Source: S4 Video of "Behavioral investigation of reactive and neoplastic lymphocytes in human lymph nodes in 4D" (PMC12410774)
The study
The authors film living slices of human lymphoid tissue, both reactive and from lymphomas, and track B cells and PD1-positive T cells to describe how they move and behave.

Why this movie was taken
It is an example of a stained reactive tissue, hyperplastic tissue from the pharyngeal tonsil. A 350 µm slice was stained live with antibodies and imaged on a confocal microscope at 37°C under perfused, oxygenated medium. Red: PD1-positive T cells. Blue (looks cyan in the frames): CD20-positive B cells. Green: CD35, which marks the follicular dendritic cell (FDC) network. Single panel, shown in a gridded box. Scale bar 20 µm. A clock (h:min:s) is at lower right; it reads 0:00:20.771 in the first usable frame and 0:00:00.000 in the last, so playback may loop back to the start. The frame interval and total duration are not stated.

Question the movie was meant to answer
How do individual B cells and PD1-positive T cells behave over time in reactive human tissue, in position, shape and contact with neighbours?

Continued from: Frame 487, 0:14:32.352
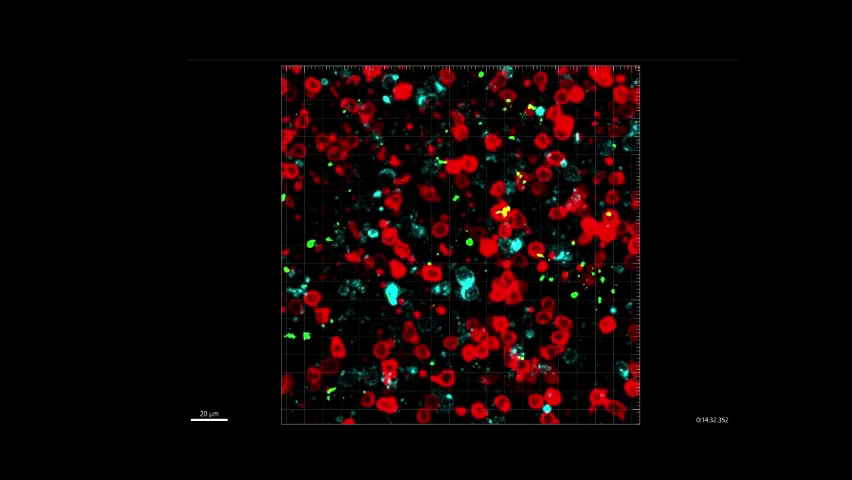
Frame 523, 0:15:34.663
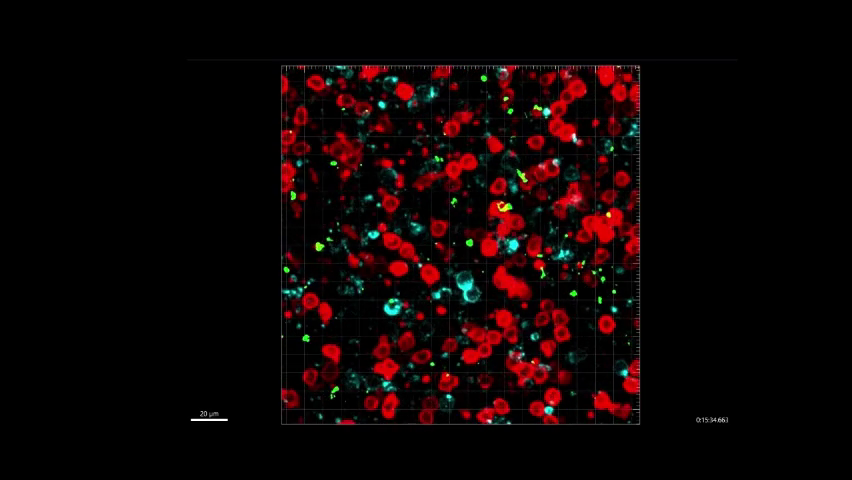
The more distant CD20-positive B cell rounds up and moves about 7–8 µm, mostly between 14:32 and 15:13, away from a T cell above it that stays in place. Its upright profile shortens by 14:53, and by 15:13 it is a thick, uneven ring about 9 µm wide around a dark interior, so active crawling combined with turning fits better than rotation alone. A CD35 spot on its upper side persists to 15:34 and travels with the cell, which makes lasting attachment likelier than chance overlap. Captured FDC material or clustered B-cell CD35 would both fit, and uptake is not shown.

The large PD1-positive T-cell cluster loosens into a lobed group by 15:13, then forms a diagonal band without reaching the still-joined B-cell pair. The T cell carrying the larger upper CD35 fragment keeps it while the fragment curls into a hook, which favours adhesion over passing overlap. Cells below pack closer, beside the bright B cell.

The smaller fragment is again one streak, so its earlier beading was probably reorientation or a depth effect rather than breakage.

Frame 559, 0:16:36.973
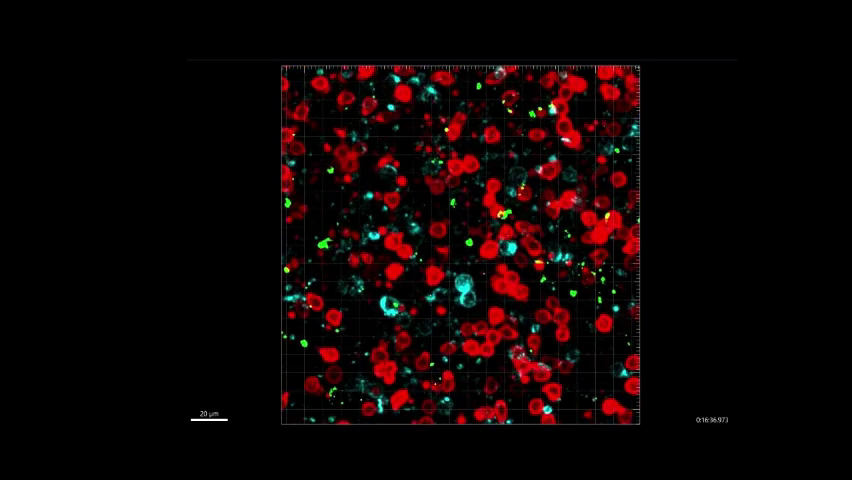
The more distant CD20-positive B cell is changing shape around its CD35 spot, or turning so that the spot is seen from another side. Its thick ring opens into a crescent by 15:55, and the spot moves from the upper side into the hollow, where it stays through 16:36. This strengthens the case for a lasting association. A cup forming around captured FDC material is possible, but rotation of a surface cluster would look much the same, and internalisation is not shown.

The PD1-positive T cell carrying the larger upper CD35 fragment stretches away by 16:36, meeting a T cell above while the fragment sits at its lower edge. Attachment to its trailing end would fit, though it may be letting go. The smaller fragment overlies another T cell, then shrinks to specks, probably by breaking up or leaving the imaged depth.

The large T-cell cluster separates into rounded, still touching cells without reaching the B-cell pair. That pair pivots more upright, its junction intact.

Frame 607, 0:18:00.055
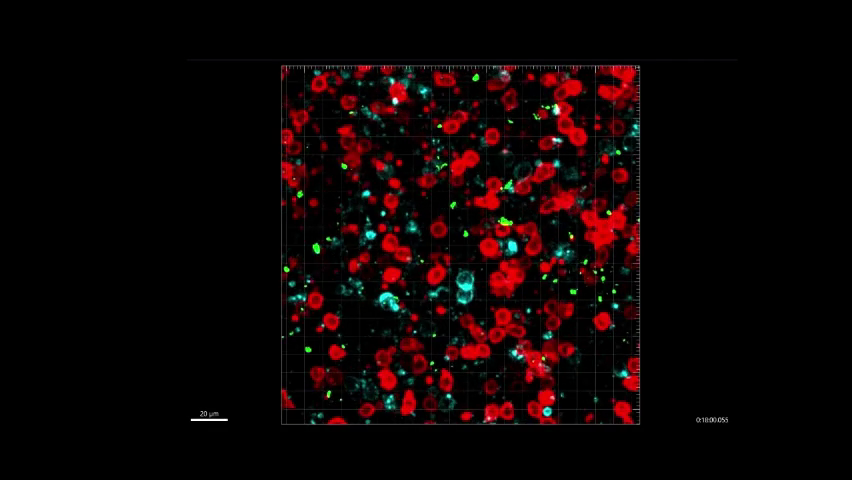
The more distant CD20-positive B cell is probably turning or deforming again, because its cup disappears while the CD35 signal returns to its surface profile. The hollow narrows and the spot breaks into specks by 17:18, and by 18:00 CD20 forms a dense cap with CD35 at its upper edge. A surface cluster rotating through the imaged depth fits this better than a cup closing around captured material, so my uptake idea is weaker, though the association itself persists.

The PD1-positive T cell carrying the larger upper CD35 fragment releases it by 16:57. The fragment flattens, shifts about 4 µm and touches a T cell below by 18:00, another possible change of carrier. The smaller fragment reappears as a streak, then a branched patch, so it probably had not broken up.

The central CD35 fragment, within about 3 µm of its start until 17:39, has moved about 5 µm and shrunk by 18:00. It may have come loose or partly left the imaged depth, though a different fragment coming into view is possible.

The central B-cell pair stays joined as the large T-cell cluster repacks roughly 9 µm away. That junction has now outlasted every T-cell probe seen there.

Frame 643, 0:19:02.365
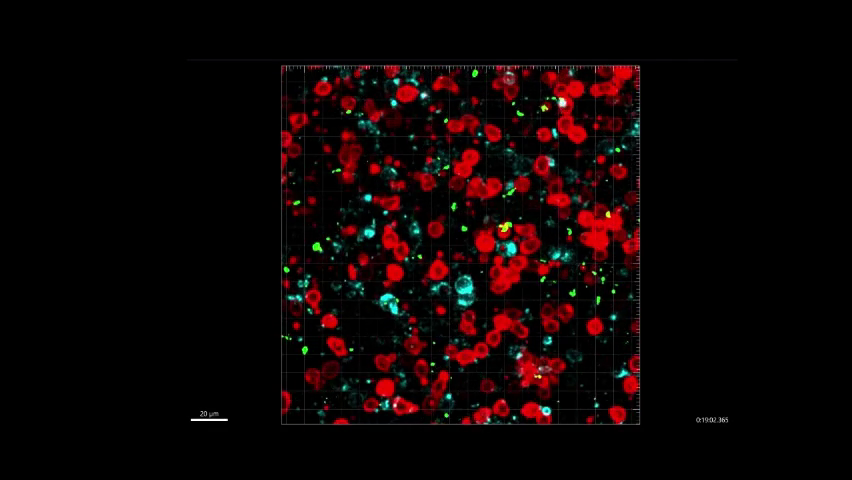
The larger upper CD35 fragment seems to have settled on a new PD1-positive T cell, as its touch at 18:00 suggested. The labels overlap by 18:20 and the overlap persists to 19:02, while the fragment curls over the cell's upper edge. Repeated capture by different T cells would fit a sticky, loosely held piece of FDC material, but depth overlap remains possible. This T cell sits against the bright CD20-positive B cell, which two other T cells flank closely, so the B cell keeps T-cell company even as individual partners change.

The central CD35 fragment moves about another 3 µm by 18:41, then stops, still small and without an obvious T cell on it, so what moved it is unclear.

The large T-cell cluster stretches into a diagonal column toward the bright B cell and stays about 10 µm from the central B-cell pair, whose junction holds. Below, separate T-cell groups link into a curved file about 35 µm long, probably another temporary alignment.

On the more distant B cell, the CD35 signal shifts to one side, then shrinks to specks as the CD20 profile becomes lobed, again favouring a rotating or deforming surface association.

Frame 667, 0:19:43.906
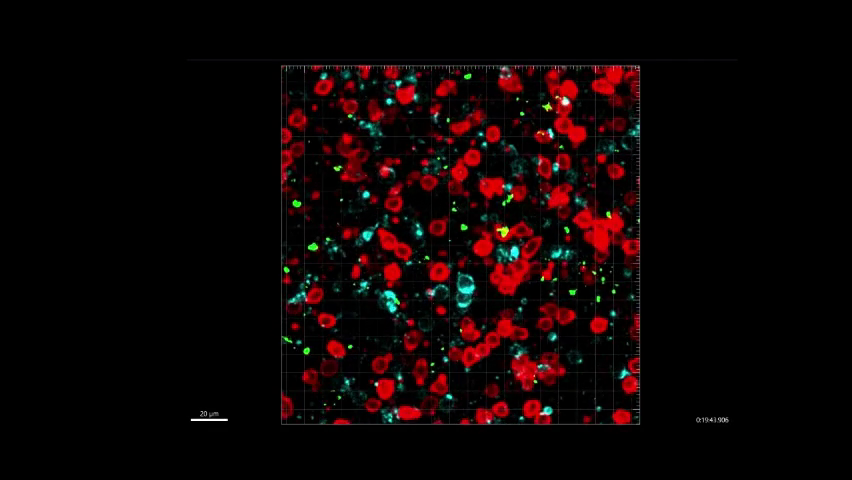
The PD1-positive T cells around the bright CD20-positive B cell are changing shape while staying beside it. The T cell on one flank draws into a tapered, diagonal form by 19:43, probably crawling along the B-cell surface, while the T cell under the larger upper CD35 fragment keeps its cargo. That fragment flattens by 19:23, then folds into a compact patch over the cell, which favours adhesion over passing overlap. By contrast, the smaller fragment only briefly overlaps a T cell at 19:23.

The large T-cell cluster shortens from a column to a wedge without reaching the B-cell pair. The pair's two rings become more distinct but remain joined, and beside them a faint CD20-positive arc becomes a nearly complete ring, probably another B cell turning or entering the imaged depth.

The curved T-cell file straightens and tightens instead of dispersing. On the more distant B cell, the CD35 specks give way to a larger edge spot, consistent with a persistent surface association.

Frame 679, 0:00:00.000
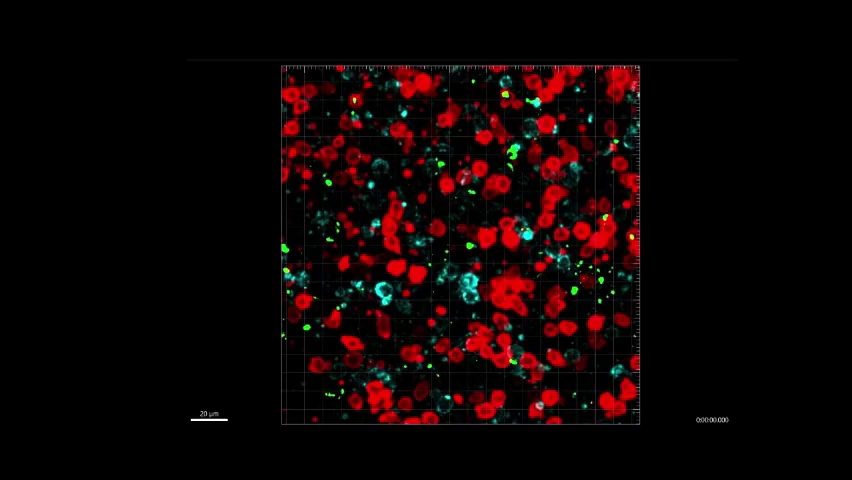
The clock returns to zero, so the cells have not suddenly rearranged: the movie has looped, and this frame shows the tissue about 20 minutes before the last one. The comparison therefore gives net change. The central CD20-positive B-cell pair was already joined at the start and ends only about 3 µm away, so its junction persists while PD1-positive T cells repeatedly change neighbours. The large T-cell cluster also remains recognisable, about 10 µm from its starting place, despite constant repacking.

The other bright B cells are less fixed: the one flanked by T cells ends about 12 µm from its start. The more distant B cell has no obvious CD35 spot at zero, but it already bore one in the 0:20 frame, so a change in depth or rotation fits better than late acquisition. If I followed it correctly, the larger upper CD35 fragment travels over 40 µm, consistent with transport by successive T cells.

The central CD35 fragment ends about 10 µm away, through the late move I saw from 18:00. Two fragments toward one edge end within 2 µm of their starts, while one at the opposite edge ends about 15 µm away, favouring local movement over whole-slice drift. Lasting pairing and brief scanning therefore coexist here, but neither demonstrates T-cell help.

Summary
In this tonsil slice, PD1-positive T cells crawl among slower CD20-positive B cells and scattered CD35-positive material. Over about 20 minutes the T cells repeatedly stretch, round up and exchange neighbours. Median frame-to-frame speeds are about 4.7 µm/min for PD1-positive spots, 3.5 for CD20 and 2.2 for CD35, yet PD1-positive spots end only about 3 µm away after two minutes, so much of the movement is local. The large cluster is a rosette at 0:20, an open network by 5:11 and a diagonal band by 15:34, yet stays in the same neighbourhood, so adhesion or crowding probably holds it loosely together. Its margin approaches the central B-cell pair around 5:53, 9:00–9:41, 10:43–11:04 and 13:50, withdrawing each time. That pair pivots but remains joined, ending about 3 µm from its start.

The larger upper CD35 fragment moves over 40 µm and appears to pass between T cells, most clearly from 12:48 to 19:43. The central fragment stays within about 3 µm until 17:39, then moves to about 10 µm from its start, mostly by 18:41. Such scanning is how T cells find antigen-presenting partners, but no signalling, help or antigen transfer is shown.

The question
Partly. T cells change position and shape within tens of seconds, and many contacts loosen within a minute or two. B cells differ: the central pair barely travels, the B cell flanked by T cells ends about 12 µm away, and the more distant one shifts about 7–8 µm between 14:32 and 15:13 while deforming. Contact lifetimes vary: T-cell probes of the central pair are brief (10:43–11:25), whereas the pair's own junction lasts throughout, and the flanked B cell keeps T-cell company as partners change. Both short and long contacts are also reported in human lymphadenitis (PMC8534096).

Individual paths in the crowded cluster are ambiguous, depth movement can mimic contact or separation, and sparse CD35 leaves the follicular location uncertain. The speeds include position error and favour cells that stay easy to follow; one movie cannot give typical contact times.

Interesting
1. *A durable B-cell pair.* The junction outlasts every T-cell probe of it. Recently divided sisters or adhering cells would fit. Persistence is fairly certain; the cause is unknown. Test with earlier imaging to catch division, a proliferation marker, and immunoglobulin sequencing of recovered pairs.

2. *CD35 material moving with T cells.* T cells may pull loose FDC membrane or B-cell debris and so redistribute it. Movement is moderately certain; carriage is less so, because fragment identity and depth are uncertain. Test with faster 3D imaging, a second FDC marker, labelled immune complexes and actin inhibition.

3. *CD35 that stays with one B cell.* The more distant B cell bears CD35 at 0:20, steadily from 3:07 to 12:07 apart from a dip at 5:11, and again from 14:32 to the end, with only a trace in between. The spot goes with the cell as it moves and changes from ring to crescent to cap (15:13–18:00). Lasting attachment is likely; whether it is captured FDC material, the cell's own CD35 or antibody-induced capping is unknown. Test by comparing Fab fragments with whole antibodies, adding a neutral membrane dye and a second FDC marker.

